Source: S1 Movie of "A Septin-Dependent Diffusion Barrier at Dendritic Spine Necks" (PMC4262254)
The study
The authors use cultured rat hippocampal neurons to examine where the cytoskeletal GTPase Sept7 sits in dendrites and spines, how dynamic it is, and whether its presence at spine necks affects the movement of membrane and soluble molecules.

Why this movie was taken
It is an example of the photobleaching (FRAP) experiments on Sept7 itself. A live neuron expresses Sept7 tagged with GFP. Two spine necks with Sept7-GFP are in view: the right one is photobleached with a laser, the left one is not and serves as comparison. The frames show red and green, but the caption does not give the colour code; elsewhere the authors pseudocolour Sept7-GFP either red or green, with an mRFP cell fill in the other colour, so which is which here is unsure. Single small field (47 by 25 pixels), 51 frames, total time 12 min (about 14 s per frame if evenly spaced). The caption does not say which frame the bleach falls in, the neuron's age or the scale.

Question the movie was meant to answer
How does Sept7-GFP fluorescence at a bleached spine neck behave over minutes, compared with an unbleached neck nearby?

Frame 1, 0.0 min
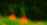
Two dendritic spines are probably rooted in this stretch of hippocampal dendrite, each with a compact septin assembly at the base of its neck. One label is concentrated in two discrete spots where the dendritic shaft gives way to faint protrusions, while the other fills the shaft and continues weakly beyond the spots. That distribution suggests that the spots are Sept7-GFP and the diffuse label is the mRFP cell fill, although the caption does not confirm it. Some of the punctate label also overlaps the fill in the shaft, which could be a dendritic pool of Sept7.

Septins are GTP-binding proteins that, in other work, join into hetero-oligomers and then filaments, often on curved or phosphoinositide-rich membrane. At a spine neck, such a scaffold could restrict movement between the spine head and dendrite. Bleaching one assembly asks whether its subunits are replaced: exchange with unbleached Sept7 would restore the signal, whereas a stable polymer would stay dim. The unbleached neighbour controls for imaging fade, focus and movement.

Both necks now hold strong, comparable Sept7 signal, so the neck on the right appears not yet bleached. A single frame shows where Sept7 accumulates, but not how fast it turns over.

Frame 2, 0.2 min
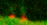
Both septin assemblies stay in place at the bases of their necks over about 14 s, and neither has been selectively lost. The presumed Sept7-GFP spots look slightly smaller, but the change affects both necks, and the shaft's Sept7 signal also weakens relative to the fill. A loss shared by bleached and comparison sites is not what a bleach aimed at one neck would produce. A small focus shift, imaging fade or noise is more likely than disassembly in both spines at once, so the right neck still appears unbleached.

The steady position fits Sept7 being held locally, probably by septin polymers bound to the neck membrane, because freely diffusing protein would not stay concentrated in such a small spot. It does not show that the individual molecules stay put: subunits could be leaving and being replaced at equal rates, and only the bleach can reveal that exchange.

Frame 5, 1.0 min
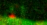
The bleach has now landed on the right neck: its Sept7 assembly holds steady through 0.7 min, then disappears by the next frame, while the left neck keeps its signal. So abrupt and local a loss is photochemical. The septin scaffold is probably still there, with its GFP dark. The fill persists in the shaft and faintly in the spine above, so the spine has not collapsed or left focus. Selective loss of the spot label also strengthens its identification as Sept7-GFP.

The dendritic shaft beneath the neck has lost its Sept7 signal too, whereas shaft farther along on either side retains some. The laser therefore also darkened part of the nearby pool that could resupply the neck. That this gap is still visible in the first post-bleach frame suggests that much shaft Sept7 is not freely diffusing, since soluble protein usually mixes over such short distances within seconds. Recovery from here will report exchange with unbleached Sept7.

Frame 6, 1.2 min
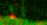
The bleached neck has regained no visible Sept7 about 14 s into the recovery, so its septin assembly is not refilling from a fast, freely diffusing pool. The cell fill traces a faint column from the shaft up through this spine. The neck is therefore still there and in view, and its missing Sept7 signal reflects bleached GFP rather than a lost spine. The unbleached neck keeps its compact, bright assembly, with changes in outline no larger than the earlier flicker.

The bleached stretch of shaft is still poor in Sept7 signal, but it may have begun to refill, from about a tenth to nearly a quarter of its pre-bleach level. One frame of so weak a signal is close to the noise. Even if real, the gain is slow for soluble protein over so short a distance, which suggests that much dendritic Sept7 is bound or moves as large complexes. Because the nearest supply was darkened as well, the lack of recovery at the neck could reflect slow delivery, slow subunit exchange, or both, and one interval cannot separate these.

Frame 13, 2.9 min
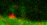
Sept7 returns to the bleached stretch of shaft during these two minutes, from about a quarter to roughly half of its pre-bleach level, while the assembly at the neck above it stays nearly dark. Some dendritic Sept7 is therefore mobile over a minute or two. That is slow for soluble protein, so it probably travels as large complexes or binds and releases on its way. The shaft is now about as bright in Sept7 as plain shaft beside the unbleached neck, so mainly the diffuse pool has come back.

At the neck, only a faint trace appears where it meets the shaft. Once the refilled shaft is allowed for, the spot holds about a tenth of its pre-bleach signal. Unbleached Sept7 is thus arriving next to the neck without accumulating there, which points to slow subunit exchange within a stable septin assembly more than to lack of delivery. The fill still marks this spine, and the unbleached neck keeps its full brightness, so neither spine loss nor imaging fade explains the difference.

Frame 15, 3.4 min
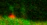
The septin assembly at the bleached neck still has not re-formed about 2.5 min after the bleach, while its unbleached neighbour stays compact and bright. A faint Sept7 trace persists at the neck base, worth about a tenth of the original spot. Almost nothing was left there just after the bleach, so the trace is better explained by a little unbleached Sept7 coming in than by molecules the laser missed.

The shaft below the neck keeps the Sept7 it has regained, at around half its pre-bleach level, so the refilling was not a one-frame fluctuation. This stretch looks poor mainly because a Sept7-rich patch lies beside it and the fill is especially strong there. Supply close to the neck is therefore reduced but present, which keeps slow exchange as the likelier limit.

At the unbleached spine, the fill shows a faint head joined by a thin strand to the Sept7 spot, supporting the assembly's position at the neck base.

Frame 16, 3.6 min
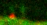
Sept7 at the bleached neck remains mostly dark about 2.7 min after the bleach, so the septin assembly has still replaced few of its bleached subunits. The faint Sept7 trace is there again, just where the neck should meet the shaft, and is slightly stronger than before, although one frame cannot show a trend. Its recurrence at that site favours a little local incorporation over random noise.

The fill outlines the bleached spine as an elongated head above its thin neck, while the neighbouring head looks fainter. Such opposite changes over 14 s are probably noise or slight focus differences rather than spine remodelling. The unbleached assembly looks rounder but stays bright and anchored. The shaft under the bleached neck again carries about half its earlier Sept7 signal, so unbleached protein is present within reach of a neck that hardly takes it up.

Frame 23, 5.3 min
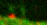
Sept7 has rebuilt only about 15% of the original spot at the bleached neck more than 4 min after the bleach, so most subunits there probably stay bound for longer than this. The faint trace at the neck base flickers from frame to frame, but on average it is slightly stronger than at 2 to 3 min. A slow rise from almost nothing fits gradual incorporation of unbleached Sept7 better than a residue that escaped the laser, which should not grow. The fill still marks both spines, and the unbleached assembly stays bright, even slightly above its earlier level.

In the shaft, a Sept7-rich patch beside the bleached neck and another farther along keep their positions, probably as septin assemblies on membrane or cytoskeleton. The bleached stretch between them is dimmer than these patches but has levelled off at a little over half its pre-bleach signal, like plain shaft elsewhere. The diffuse pool has thus returned while the neck lags, which makes slow exchange a better explanation than missing supply.

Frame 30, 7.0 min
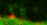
Sept7 at the bleached neck remains far from rebuilding its assembly about 6 min after the bleach: the spot holds roughly a sixth of its original signal. The trace recurs in frame after frame where the neck meets the shaft, flickering around a level that has crept up since the first minutes. A small exchanging fraction is the simplest cause, and most subunits probably exchange over longer than this, if they exchange at all.

The unbleached assembly stays bright and anchored, and the fill continues to mark both spines. Imaging fade or loss of the spine therefore cannot account for the missing recovery.

The shaft's Sept7 patch beside the bleached neck keeps its place, which suggests a bound pool, whereas the patch farther along begins to weaken. The bleached stretch between them holds the level it had regained, so unbleached Sept7 remains available near the neck.

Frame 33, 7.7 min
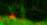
Sept7 at the bleached neck has reached about a fifth of its original signal nearly 7 min after the bleach, a small recovery that has built up slowly since the first minutes. The trace is hard to tell from the shaft edge by 7.7 min, but the signal there has not dropped. Since almost nothing remained after the bleach, this is probably unbleached Sept7 joining the neck assembly, while the larger part of the assembly keeps its bleached subunits. The fill still runs up this spine as an elongated column, and the unbleached assembly remains compact and bright, so the neck is present and Sept7-GFP is still readily detectable next door.

The shaft's Sept7 patch beside the bleached neck stays in place, and diffuse signal continues beneath the neck at about half its pre-bleach level. Fluorescent Sept7 therefore lies within reach, so slow subunit exchange limits recovery more than lack of supply does, although some of the shaft signal may itself be bound.

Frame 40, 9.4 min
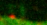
Sept7 at the bleached neck levels off at about a fifth of its original signal some 7 to 8 min after the bleach, then eases slightly by 9.4 min. The trace at the neck base is clearest between about 8 and 9 min, yet never approaches the compact spot next door. This fits two populations of Sept7 at the neck: a small part that is replaced within minutes and a majority that stays bound for the whole period, probably within a septin polymer.

The unbleached assembly stays anchored but starts to dim, to a little over 90% of its pre-bleach level, so a slight loss of signal now affects the comparison neck too and may explain the easing of the trace. The fill still runs up the bleached spine.

Sept7 signal also persists in the shaft beside and beneath the bleached neck. Its presence without matching accumulation above it again favours slow subunit exchange, though how much of that shaft pool is free to bind is unknown.

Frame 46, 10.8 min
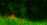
Sept7 signal now fades at every site: the unbleached assembly falls steadily from about 90% to 76% of its pre-bleach level between 9.6 and 10.8 min, and Sept7 in the shaft falls with it, while the fill barely changes. So general a loss, with the spot keeping its place and width, points to GFP fading or reduced excitation rather than septin disassembly at one neck.

The faint trace at the bleached neck base weakens over the same minutes, to around 14% of the original spot. Measured against its fading neighbour it is about 17%, so the small recovery is largely still there, and nearly 10 min after the bleach most of the assembly has not been replaced.

The fill now more often traces a thin, slanting strand rising from the unbleached assembly, supporting its position at the neck base. Sept7 signal also remains in the shaft directly under the bleached neck. If some of that pool is mobile, slow exchange limits recovery more than supply does.

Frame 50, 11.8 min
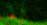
Sept7 at the bleached neck has not rebuilt its assembly almost 11 min after the bleach, so most of its subunits probably stay in place for longer than that. The weak trace lingers at the neck base and dims further, to less than a tenth of the original spot. Part of this follows the general fade; the rest is too faint to tell from noise, so it is no evidence that the few new subunits left again.

The unbleached assembly is now at about 70% of its pre-bleach level and stays anchored under its thin spine. Shaft Sept7 has dimmed similarly and the fill hardly at all, so this continues a steady fade of Sept7-GFP rather than flicker at one neck. The fill still rises into the bleached spine, so its neck persists.

Together this fits a mostly stable septin polymer with a small exchanging fraction, which in principle could serve as a lasting scaffold or diffusion barrier at the neck. The movie does not test barrier function. Because the shaft beneath regained Sept7 minutes ago, limited supply is at most a minor contributor.

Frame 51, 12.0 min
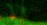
Sept7 at the bleached neck has still not re-formed an assembly in this last frame, about 11 min after the bleach, so most of its subunits probably outlast the recording in place. The trace at the neck base is thinly spread along the shaft edge and too weak in a single faded frame to measure reliably.

The fill shows both spines clearly here: a slanting strand rises from the unbleached Sept7 spot, and an elongated head stands above the bleached neck. The spine has therefore outlasted the loss of its Sept7 signal. The strand leans more than it did in the middle of the recording while its base stays put, so the spine may be bending over an anchored septin assembly. The unbleached assembly is now at about 60% of its pre-bleach level, in line with the fading of Sept7-GFP throughout the shaft, and keeps its place.

Slow exchange within a septin polymer remains the best explanation. Sept7 signal persists in the shaft beneath the bleached neck. Some of it may be bound, but enough moved in during the first minutes to show that supply was not cut off.

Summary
Two dendritic spines each carry a compact Sept7 assembly where the neck meets the shaft, as other work reports for Sept7 (PMC9114808), while the presumed mRFP fill marks the dendrite and continues faintly into the spines. Septins form hetero-oligomers and filaments on membrane, and such a polymer could hold Sept7 at this site. Both assemblies were bright through 0.7 min. By 1.0 min the right one had lost about 95% of its signal, as had most Sept7 in the shaft beneath it, consistent with laser bleaching, while the fill still marked its spine. The shaft refilled over the next few minutes, to a little over half its earlier level. No compact spot re-formed at the neck, but a faint trace grew slowly there, to about a fifth of the original spot by 7 to 8 min. From about 7 min all Sept7 signal faded, the unbleached assembly ending near 60% of its pre-bleach level with its place and width unchanged, while the fill lost less than a tenth. The septin scaffold therefore probably remained at the bleached neck with its GFP dark, exchanging only a small part of its subunits.

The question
Sept7-GFP at the bleached neck recovers slowly and only slightly, to about 20% of its earlier spot signal once the shaft beneath is allowed for, whereas the unbleached neck keeps a distinct spot throughout. Compare 0.7 min with 1.0, 2.9, 8.2 and 12.0 min. The movie answers this clearly for this pair of necks and only partly answers why. Slow subunit exchange fits best, because the nearby shaft regained Sept7 within minutes while the neck lagged; depleted supply may have added some delay. Late fading hides whether recovery would have continued. A firm recovery fraction would need raw intensities and more spines. The label assignment is inferred, though selective bleaching supports it.

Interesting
First, the bleached shaft refilled over about 2 min, too slowly for free protein, and stopped near the level of plain shaft (1.0 to 5.3 min). A mobile diffuse pool may coexist with bound septin assemblies such as the lasting patch beside the neck. Confidence is moderate. Bleaching shaft alone, beside a soluble GFP control, would test this.

Second, the trace at the bleached neck base (2.9 to 8.4 min) grew from almost nothing, so it is probably a small exchanging fraction rather than Sept7 that escaped the laser. Confidence that it is real is good, and in its cause moderate, since Sept7 on nearby shaft membrane could contribute. Photoactivated Sept7 in the shaft, followed for longer, would test it.

Third, the fill strand above the unbleached assembly leans increasingly after about 10 min, while the Sept7 spot and the other spine stay put. A spine might bend over an anchored septin base. Confidence is low to moderate, because the strand is faint and also slanted somewhat early on. Brighter three-dimensional imaging, with and without Sept7 knockdown, would test it.

